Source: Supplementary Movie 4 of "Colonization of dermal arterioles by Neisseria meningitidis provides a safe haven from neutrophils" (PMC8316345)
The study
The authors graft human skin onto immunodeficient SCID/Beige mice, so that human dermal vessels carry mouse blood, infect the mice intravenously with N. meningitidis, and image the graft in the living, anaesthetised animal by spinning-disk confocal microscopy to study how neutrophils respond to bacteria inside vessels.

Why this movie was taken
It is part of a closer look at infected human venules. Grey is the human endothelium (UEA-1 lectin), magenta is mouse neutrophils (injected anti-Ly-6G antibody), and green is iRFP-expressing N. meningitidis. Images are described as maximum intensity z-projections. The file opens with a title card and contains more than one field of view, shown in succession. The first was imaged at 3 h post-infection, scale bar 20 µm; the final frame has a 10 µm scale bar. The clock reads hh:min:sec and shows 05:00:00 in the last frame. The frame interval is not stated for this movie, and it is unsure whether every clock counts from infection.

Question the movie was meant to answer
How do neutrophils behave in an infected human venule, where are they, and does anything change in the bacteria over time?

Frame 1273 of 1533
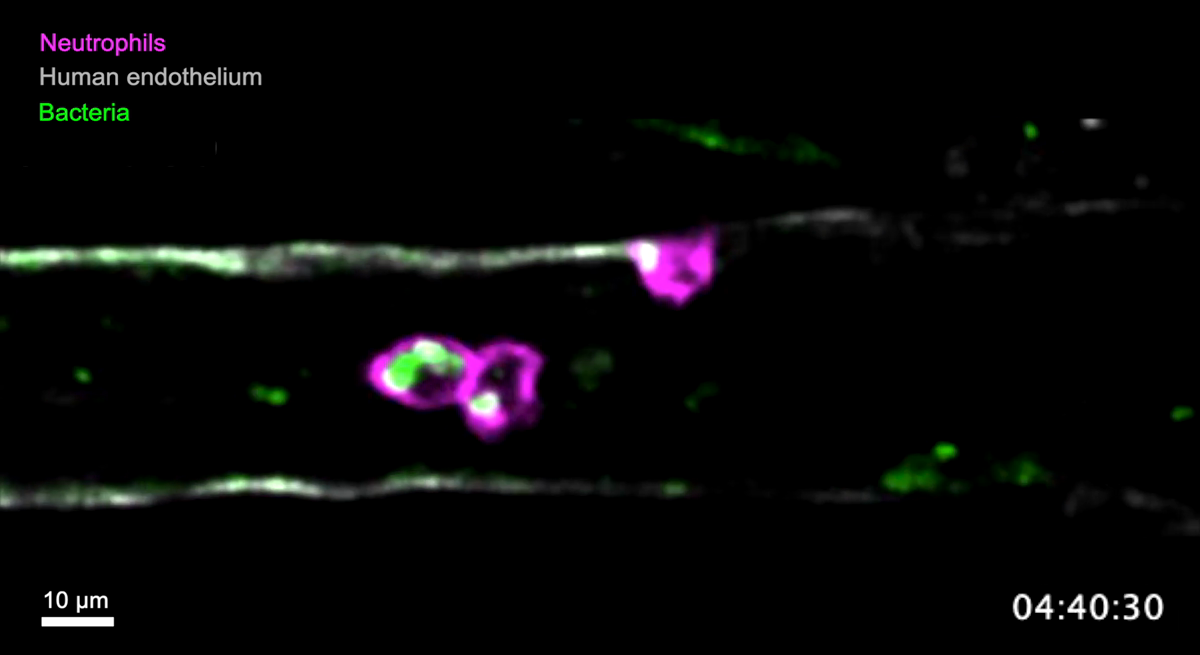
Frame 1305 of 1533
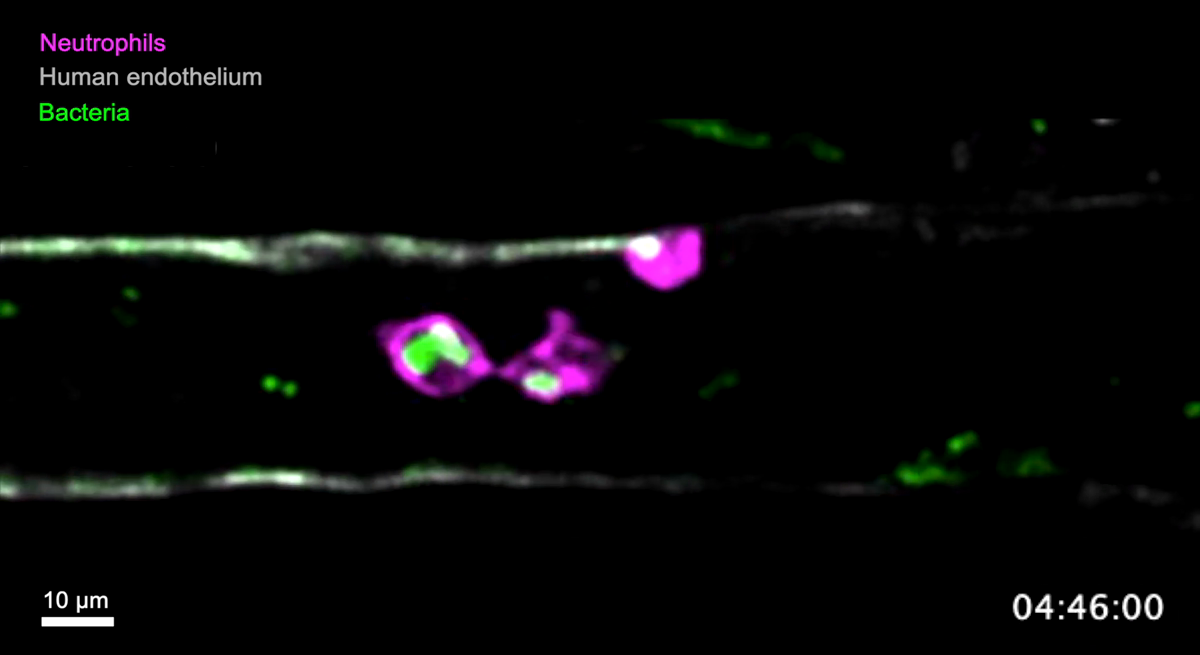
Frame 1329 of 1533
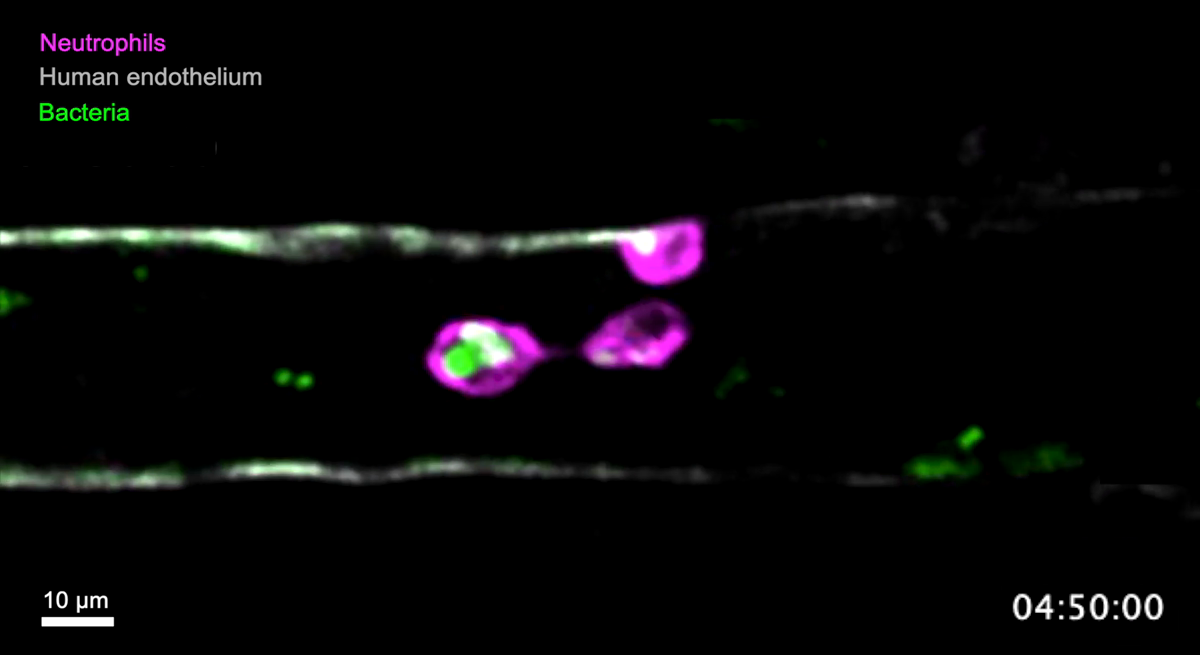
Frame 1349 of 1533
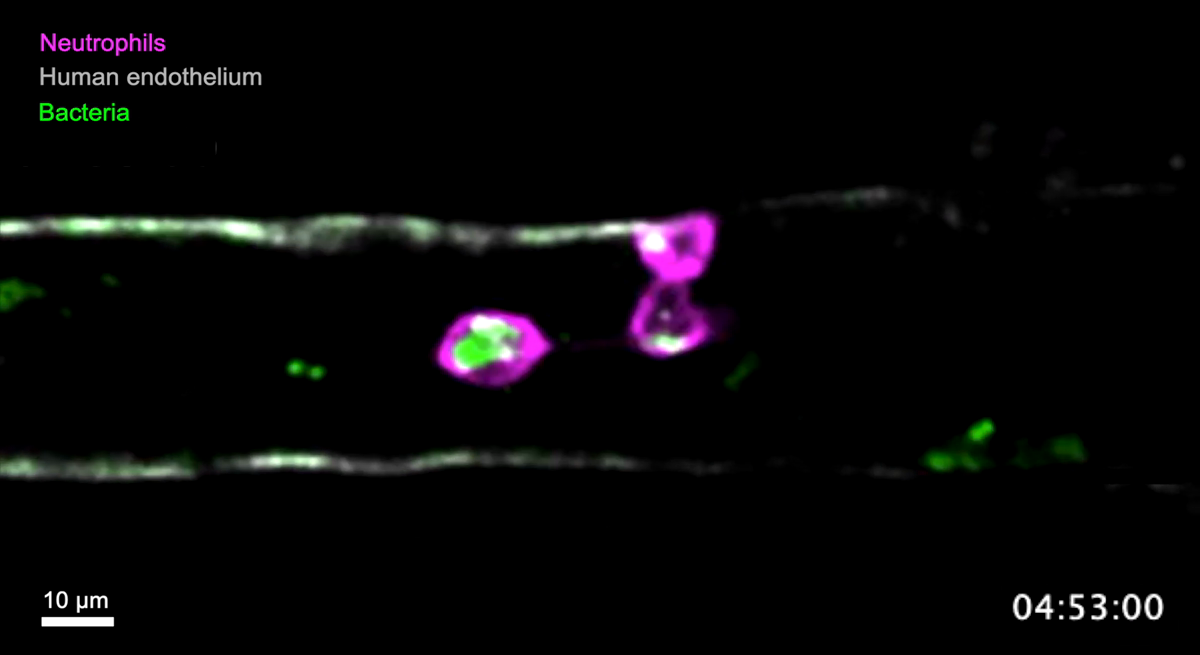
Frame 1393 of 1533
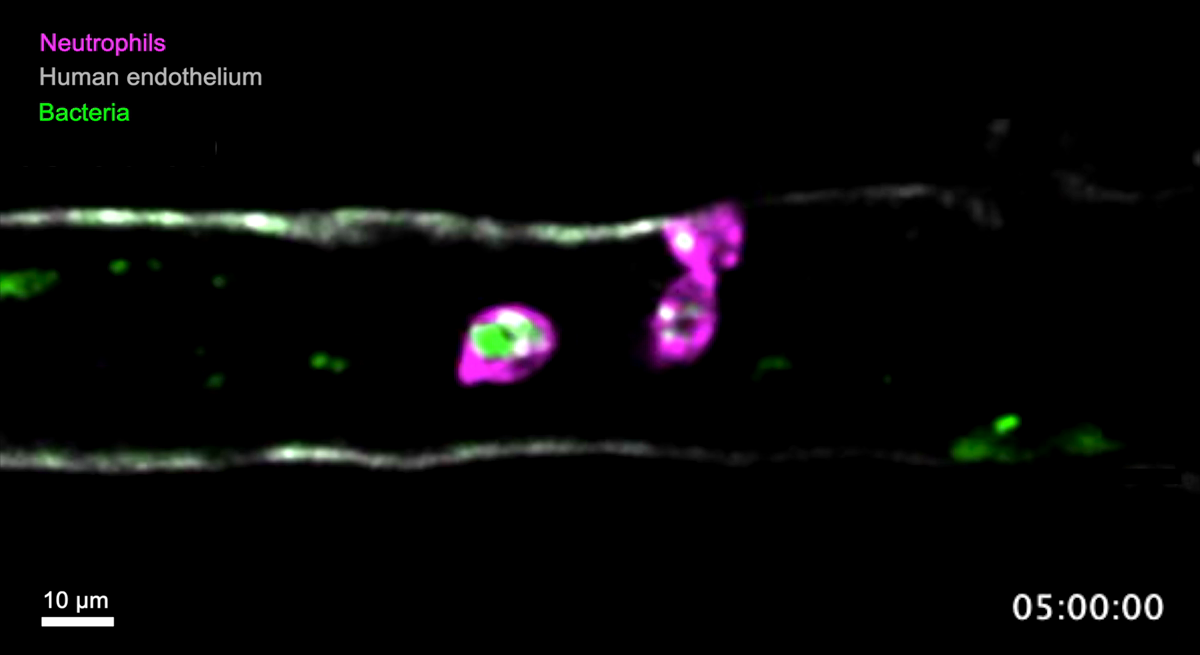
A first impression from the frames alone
Two bacteria-carrying neutrophils stay joined by a long Ly-6G-positive strand that thins, looks beaded and breaks. Seen: a broad contact at 04:40:30 narrows to a short bridge by 04:46, then to a faint strand (notes: about 12 µm by 04:53). At 04:54 a denser segment sits mid-strand, and the strand is gone by 05:00. The partner crawls on while the loaded cell hardly follows. A tiny bacterial speck lies near the loaded cell's end of the strand at 04:53, but it may be unrelated wall bacteria. Established: crawling leukocytes can form membrane tethers and retraction fibres and leave membrane behind. Inference: neutrophils sharing an infected site may pull tethers from each other, exchange membrane or even cargo, or one may have been squeezed from the other's adhesion. A DNA strand is less likely because the strand carries a surface marker. Exchange of cargo is not shown.

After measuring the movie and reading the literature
Two bacteria-filled neutrophils part, leaving a snapping thread
In one filmed case inside an infected blood vessel, two touching white blood cells carrying bacteria moved apart, and a thin thread bearing a neutrophil surface marker stretched about 10 µm between them and snapped, with no detected sign that bacteria passed along it.

What cannot be tested comes first. This is one event in one pair of cells, in a deconvolved maximum projection with no membrane, DNA or nuclear dye. Whether the strand is membrane, and what pulled it, is inference.

Neutrophils crawling in a vessel drag their rear ends, and their membrane pulls easily into threads. The question was whether two neutrophils that had taken up meningococci stayed joined by such a thread.

The thread is in the pixels. The pair's contact narrows to a neck at about 04:46. Over 12 successive time points from frame 1324, a Ly-6G-positive strand spans a gap growing from about 2 to 10-12 µm. Its signal is faint, with a median of 12-39 grey levels, but a parallel control path reads zero in 11 of 12 frames; at 1345 the strand itself touches zero. It has a swelling at 1336 and 1354. It breaks between frames 1357 and 1360, near 04:55, leaving stubs on both cells, and the loaded cell's stub shortens. After drift correction, the loaded cell moves under 1 µm while its partner's edge moves nearly 7 µm.

At 04:00 the pair already appears as two rimmed bodies sharing a bright interface. For more than 20 minutes afterwards they form a compact mass that cannot be separated, with a focus jump, so one unbroken contact is likely but not shown.

The best explanation is mechanical: an adhesion between two neutrophils is peeled apart, drawing out a tether or retraction strand that snaps. Stubs on both sides argue against a projection coincidence; the broad origin and intact cells argue against DNA; the early septum argues against one cell splitting. None of these is excluded.

Cargo exchange has no support: strand green is near zero, the loaded cell's bacterial area is flat, and the nearby speck is fixed in the tissue. One measurement is less tidy: the partner's green area rises from about 0 to 6 µm² while the strand exists, though it had been 9-10 before.

No repeat was established. Field 1 gave none at coarser pixels. TNF-treated vessels without bacteria gave 8-34 unresolved hits, so no dependence on bacteria can be claimed. Movies 5 and 6 are too coarse.

The paper uses this movie for crawling and engulfment; its searched text, Figs 5 and 6 and supplementary text do not mention tethers. The nearest known work is the review of neutrophil tethers (PMC8230032), with tethered neutrophil-macrophage shuttling next (PMC6746390). What remains new is a single two-neutrophil example of a familiar behaviour.

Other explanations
(1) DNA strand (NET) coated with Ly-6G antibody: about 7%. For: thin, beaded, intravascular. Against: it grows out of a broad contact, both cells stay intact, stubs shorten, and no bacteria stick to it. Untested without a DNA dye.
(2) One neutrophil splitting in two (cytoplast shedding): about 8%. For: a cytokinesis-like neck; the bodies form one mass of about 190-290 µm² before separation, and cannot be separated for over 20 min. Against: two rimmed bodies with a bright septum at the start, and final areas of about 147 and 120 µm². Untested without a nuclear label.
(3) Out-of-plane third cell or debris in projection: about 5%. Against: the strand ends follow both cells, length grows in near-continuous steps, and stubs appear on both sides. Untested without z-sections.
(4) Open nanotube carrying cargo: about 4%. For: the partner's green area rises from about 0 to about 6 µm² while the strand is present. Against: it had been 8.7-9.8 before; strand green is 0-5; the loaded cell's area shows no drop. The green channel is saturated, so small transfers are untested.
(5) Compression or frame-blending artefact: about 1%. Twelve successive time points with a near-zero control path.

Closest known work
Nearest opened: PMC8230032 (passages read; review, Biomechanics of Neutrophil Tethers). Same: neutrophil membrane forms thin tethers up to about 20 µm, seen in vivo, that break at any point along their length. Differs: tethers from cells rolling on endothelium under flow, short-lived and 110-200 nm wide. Left as new: one example between two bacteria-laden neutrophils, formed over minutes.
PMC6746390 (passages read; fungal shuttling in zebrafish). Same: two phagocytes drawn out and tethered as one departs, with phagocytosed microbes. Differs: neutrophil to macrophage, with cargo transferred; its neutrophil-to-neutrophil transfers were by drop-off and reuptake.
PMC10431918 (passages read; CD31 and uropod detachment). Same: a neutrophil stretches a rear attachment before it releases. Differs: the anchor is basement membrane.
PMC7806483 (neutrophil trails) and PMC3736131 (neutrophil cytonemes that tether bacteria): search openings only, not opened.
None of the 8 searches returned this exact case; the search covers titles and abstracts only.

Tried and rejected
Cargo transfer: no green in the strand and flat area in the loaded cell, but the partner's area fluctuates 0-10 µm², so this is 'no evidence for', not 'excluded'. Green speck as cargo: stationary in tissue and off the strand. Bead transport: peaks shift between frames near clipping, not claimed. Recoil of the loaded cell body at rupture: none beyond drift noise. First strand detector: caught the known strand in only 1 frame, so its nulls were discarded. Revised detector: finds it in 10 of 12 joined frames; gives 3 hits earlier in field 2 (946, 997, 1000; by position on the compact pair, not a strand), 0 in field 1 at three settings, and 8, 15 or 34 hits in Movie 2 depending on threshold. Viewed, the Movie 2 hits are short necks or faint links in crowded, out-of-focus cells; this control without bacteria therefore speaks against any claim that bacteria are needed. Some rows of a check (1342-1351, after 1363) latched onto other objects and were replaced by a check.

